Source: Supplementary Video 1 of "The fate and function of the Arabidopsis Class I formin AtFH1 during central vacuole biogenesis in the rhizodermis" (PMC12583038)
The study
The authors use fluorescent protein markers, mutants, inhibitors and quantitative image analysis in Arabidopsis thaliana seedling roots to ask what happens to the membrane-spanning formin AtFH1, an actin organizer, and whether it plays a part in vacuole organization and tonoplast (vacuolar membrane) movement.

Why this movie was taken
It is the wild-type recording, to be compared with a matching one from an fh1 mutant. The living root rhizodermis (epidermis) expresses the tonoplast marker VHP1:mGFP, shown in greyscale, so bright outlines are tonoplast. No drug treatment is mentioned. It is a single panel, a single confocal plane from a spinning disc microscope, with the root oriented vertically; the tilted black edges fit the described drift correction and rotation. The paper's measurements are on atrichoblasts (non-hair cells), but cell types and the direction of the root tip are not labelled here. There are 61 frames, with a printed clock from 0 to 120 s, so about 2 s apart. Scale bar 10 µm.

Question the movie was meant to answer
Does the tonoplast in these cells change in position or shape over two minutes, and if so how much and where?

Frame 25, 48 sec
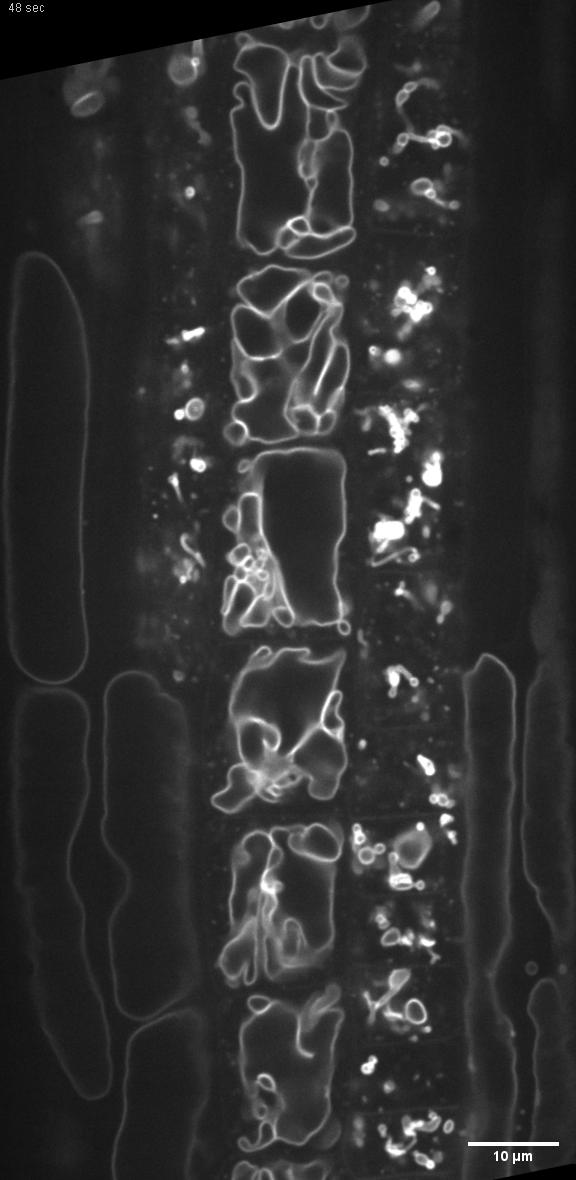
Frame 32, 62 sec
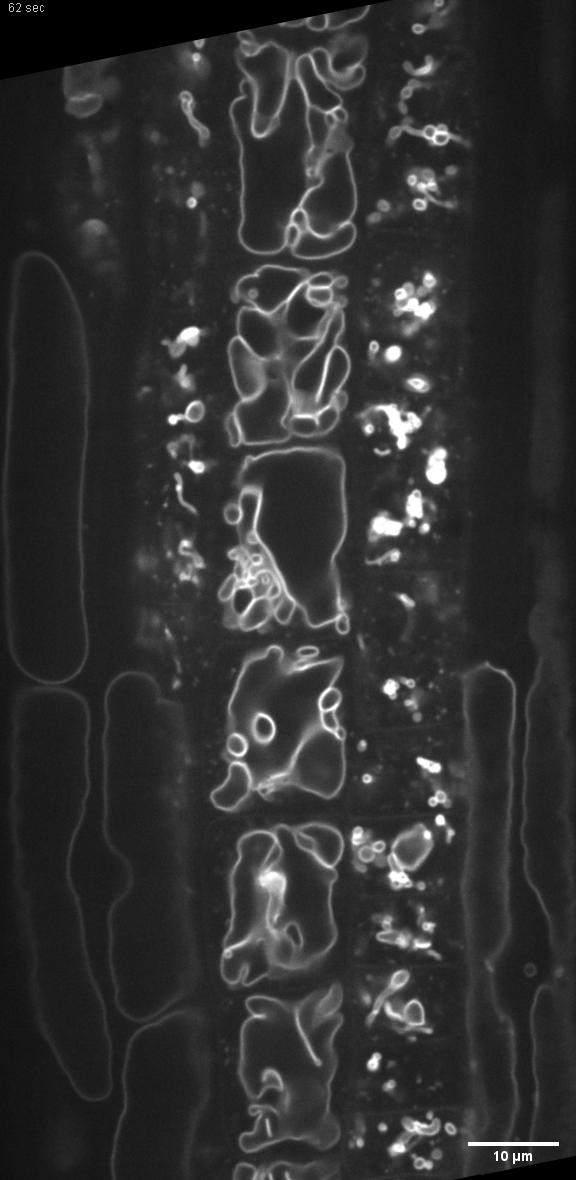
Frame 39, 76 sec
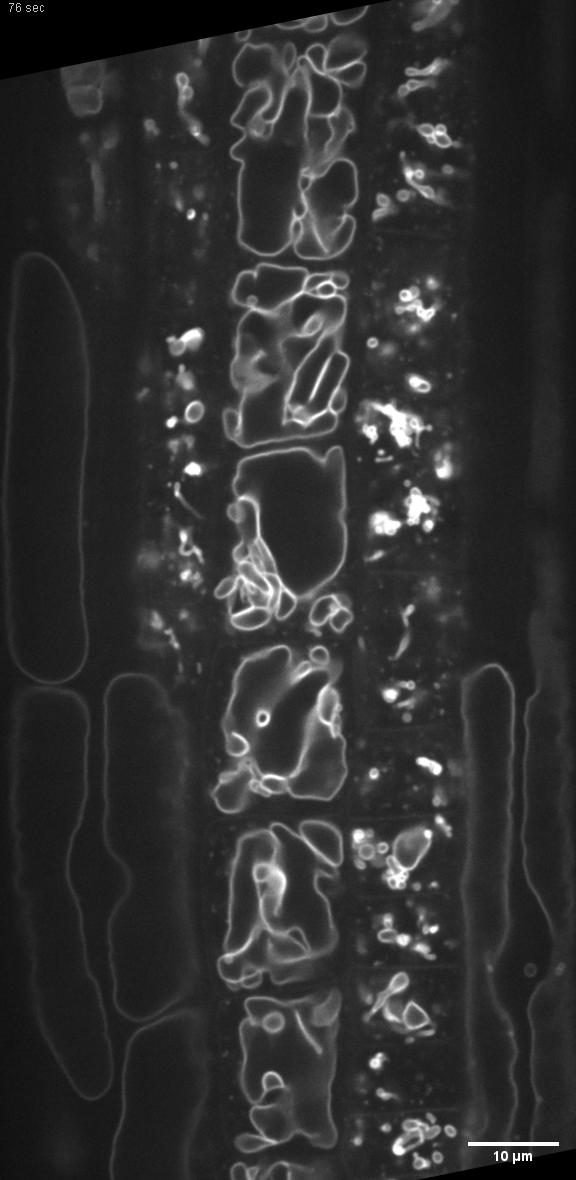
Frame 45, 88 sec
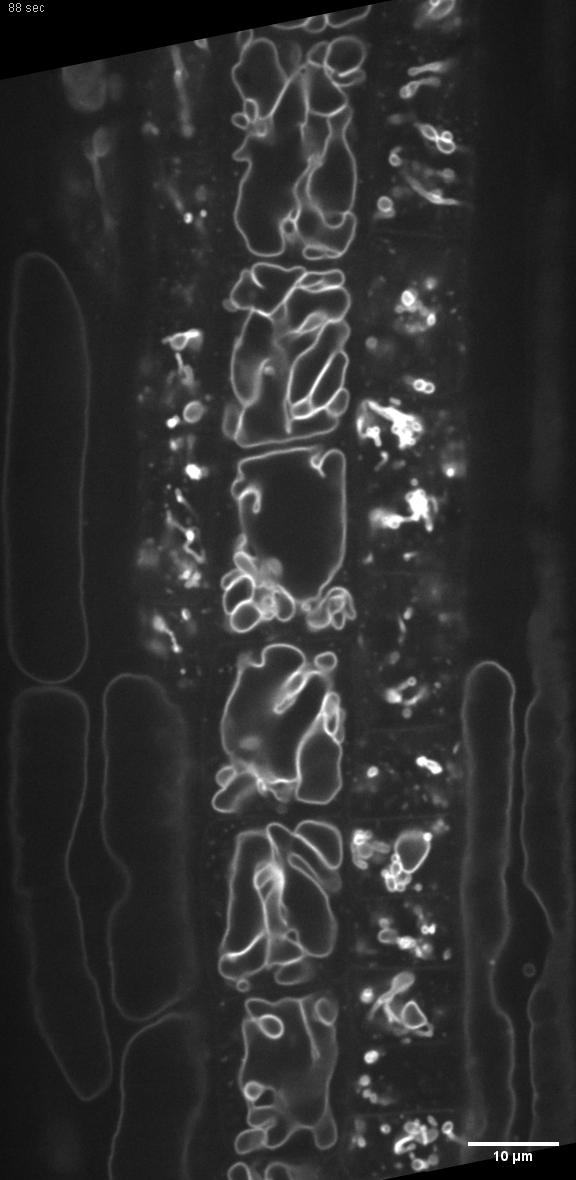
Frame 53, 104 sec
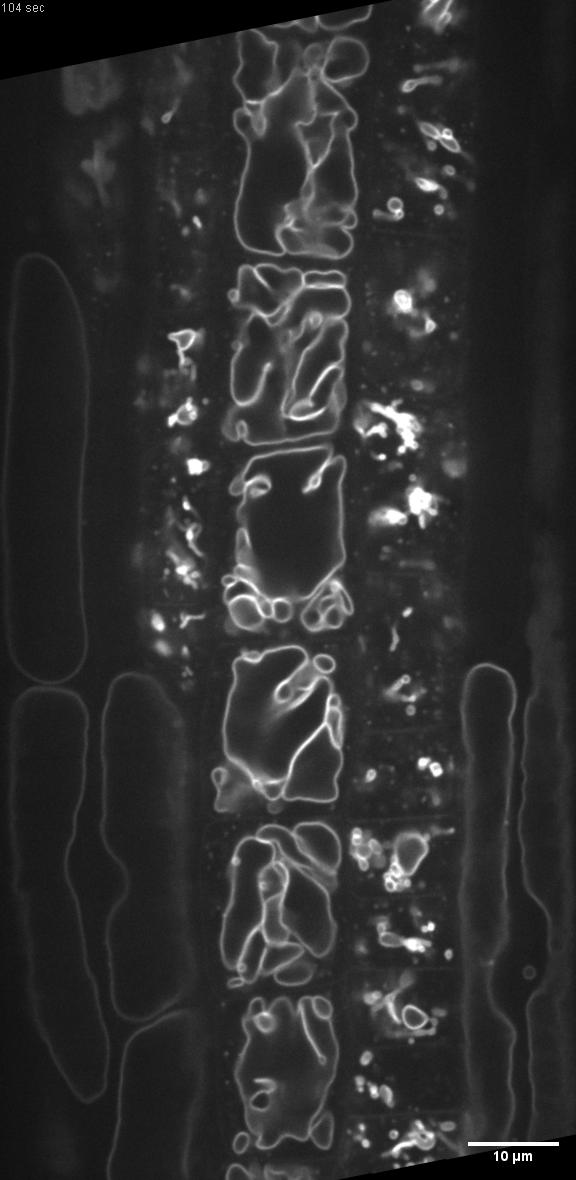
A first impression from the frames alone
Two cells show the same order: partition opens, its free edge curls into a hook, then a ring appears. Seen: in the fourth cell a cross-partition parts from about 36 s, its free end is hooked by 44 s, and a closed bright ring stands in the lumen from about 56 s. In the third cell the finger's partition loses its lower end at 82-84 s, hooks by 88 s, forms a small loop by about 102-106 s, and is a disc, then a ring, by 118 s. The notes treat these as separate events. Inference: a partition is a double tonoplast sheet, and its free rim is a sharply bent edge. Such an edge could lower its bending cost by curling toward a closed cup, much as an autophagosome precursor closes. Intravacuolar rings could then be remnants of opened partitions, and lumen joining would leave membrane inside the vacuole. Sheets sliding through one plane could mimic this, but the repeated order deserves a test.

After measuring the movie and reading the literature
Vacuole membrane rings look like slices through folds
In living root cells, hooks and then bright rings of vacuole membrane do appear, but in all four cases found the ring touches or joins other vacuole membrane, so they are more likely slices through moving folds than edges that curled shut.

What cannot be tested comes first. Deciding whether a membrane edge curls shut needs a z-stack and a lumenal dye. These files have one plane and one membrane marker, so the cause below is inferred.

The vacuole of a young root epidermal cell is a folded, restless compartment. Its membrane, the tonoplast, forms fingers, sheets and pockets. The first reader saw two cells in which a partition opened, its edge hooked and a ring appeared, and proposed that a free rim curls closed.

The order is clear in one of those two cells. In cell 4 a free end appears at 34 s, bends over, and a closed ring stands in the lumen by 52-54 s. In cell 3 the hook is mostly the arch of an older finger, left when its lower leg fades at 82-84 s, though the end bends further afterwards. Looking wider added two hook-then-ring cases, in cell 6 and in the fh1 movie, where no opening was seen. So the pattern is commoner than I first reported, and my earlier '1 of 100' base rate is withdrawn because the detector missed rings and counted blur.

What the rings do argues against closed remnants. In four of four cases the ring touches or joins other tonoplast in the plane. In cell 4 the hole shrinks from 229 px to nothing in about 20 s while a strip from the upper fold advances and merges with it at frame 42, separates at 43 and merges again at 44. In two of four, cells 3 and 6, a filled disc precedes the final ring, as when a dome is cut tangentially. Free ends need not curl: a nearly straight blade in cell 6 lasts about 70 s, and six other clear free ends make no ring in the frames examined. An fh1 partition opens and rejoins within about 8 s. The two-fold wall signal fits either idea.

Against my reading, cell 4 looks continuous while it curls, its ring is isolated for about 20 s, and contact in one plane does not prove continuity.

The source paper pictures the final frame in Fig. 7A and plots motility in Figs 7, 8 and S5, but the passages read do not describe these events. Gapped sheets, tethered curls and double-layered spheres are already known (PMC1190192; PMC4411111). The paper behind this marker line could not be read.

Verdict: attached folds crossing or reshaping in the plane are most likely (about 80%). True edge curling in cell 4 remains possible (about 8%).

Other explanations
1. Free rim curls to lower edge cost and closes into a remnant (first reader), about 8%. For: continuous curl in 1 cell (cell 4); double-strength wall, which any double fold also gives; theory for free double-membrane sheets (PMC3299685). Against: 4 of 4 rings touch or join membrane; a nearly straight free blade in cell 6 lasts about 70 s; 7 clear free ends make no ring; cell 3 hook largely predates its gap.
2. Streaming or actin actively drags a strand or sheet into a loop or bulb, about 10%. For: general motility is LatB-sensitive (Fig. 8C-D). Against or untested: no actin label and these events were not scored; it can coexist with the best explanation.
3. True lumen fusion leaving membrane inside, about 1-2%. No lumen marker, so untested; one gap re-closes.
4. Splice, saturation or GFP-dimer bulbs, under 1%. No jump; marker is monomeric GFP reported free of obvious bulb artefacts (PMC12821817).

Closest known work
Nearest opened: PMC1190192, Reisen 2005. Same: tonoplast sheets with gaps seen in 3-D though single sections suggest separate lumina; curled folds brighter than the tonoplast they are tethered to; double-membrane spheres at least twice tonoplast brightness, attached to the perimeter. Differs: tobacco suspension cells; curling in plasmolysis, spheres under PEG; no opening-hook-ring order.
PMC4411111 (opened), RBB1: bulbs continuous with the tonoplast; apparent strands may be sections of sheets; a bulb may form when a strand fails to elongate. Differs: mainly cotyledon and hypocotyl, not from an opened partition.
PMC4371836 (Segami 2014; tried, NOT readable): origin of this marker line. Via PMC4411111 it reports intravacuolar spherical structures about two-fold tonoplast intensity with non-dimerising GFP. It may already show how they form; unchecked.
PMC3299685 (opened): theory of double-membrane sheet closure; no tonoplast in passages read.
PMC12821817 (opened): same group and marker; tonoplast structure varies greatly along z.
Left as new: only the 2 s time order of hook and ring in unstressed root epidermis, in 4 cases.

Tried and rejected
Detector counts as a base rate (61 + 39 free-end tracks, 2 + 2 ring tracks): looking at the 46 longer tracks showed many are blur or junctions, and the detector missed rings in cells 3 and 6 and the Video 2 loop. So '1 of 100' from my first version is withdrawn. Fixed-line band brightening: confounded by sideways movement; replaced by the strip-tip and joining-path test. Wall brightness: both ideas predict about 2x. Lumen mixing: membrane-only marker. Component area for the cell 3 ring: merges with the wall, radial profiles used instead. Video 2 cell 1 has a bending end at frames 7-13 beside an existing compartment: ambiguous, not counted.

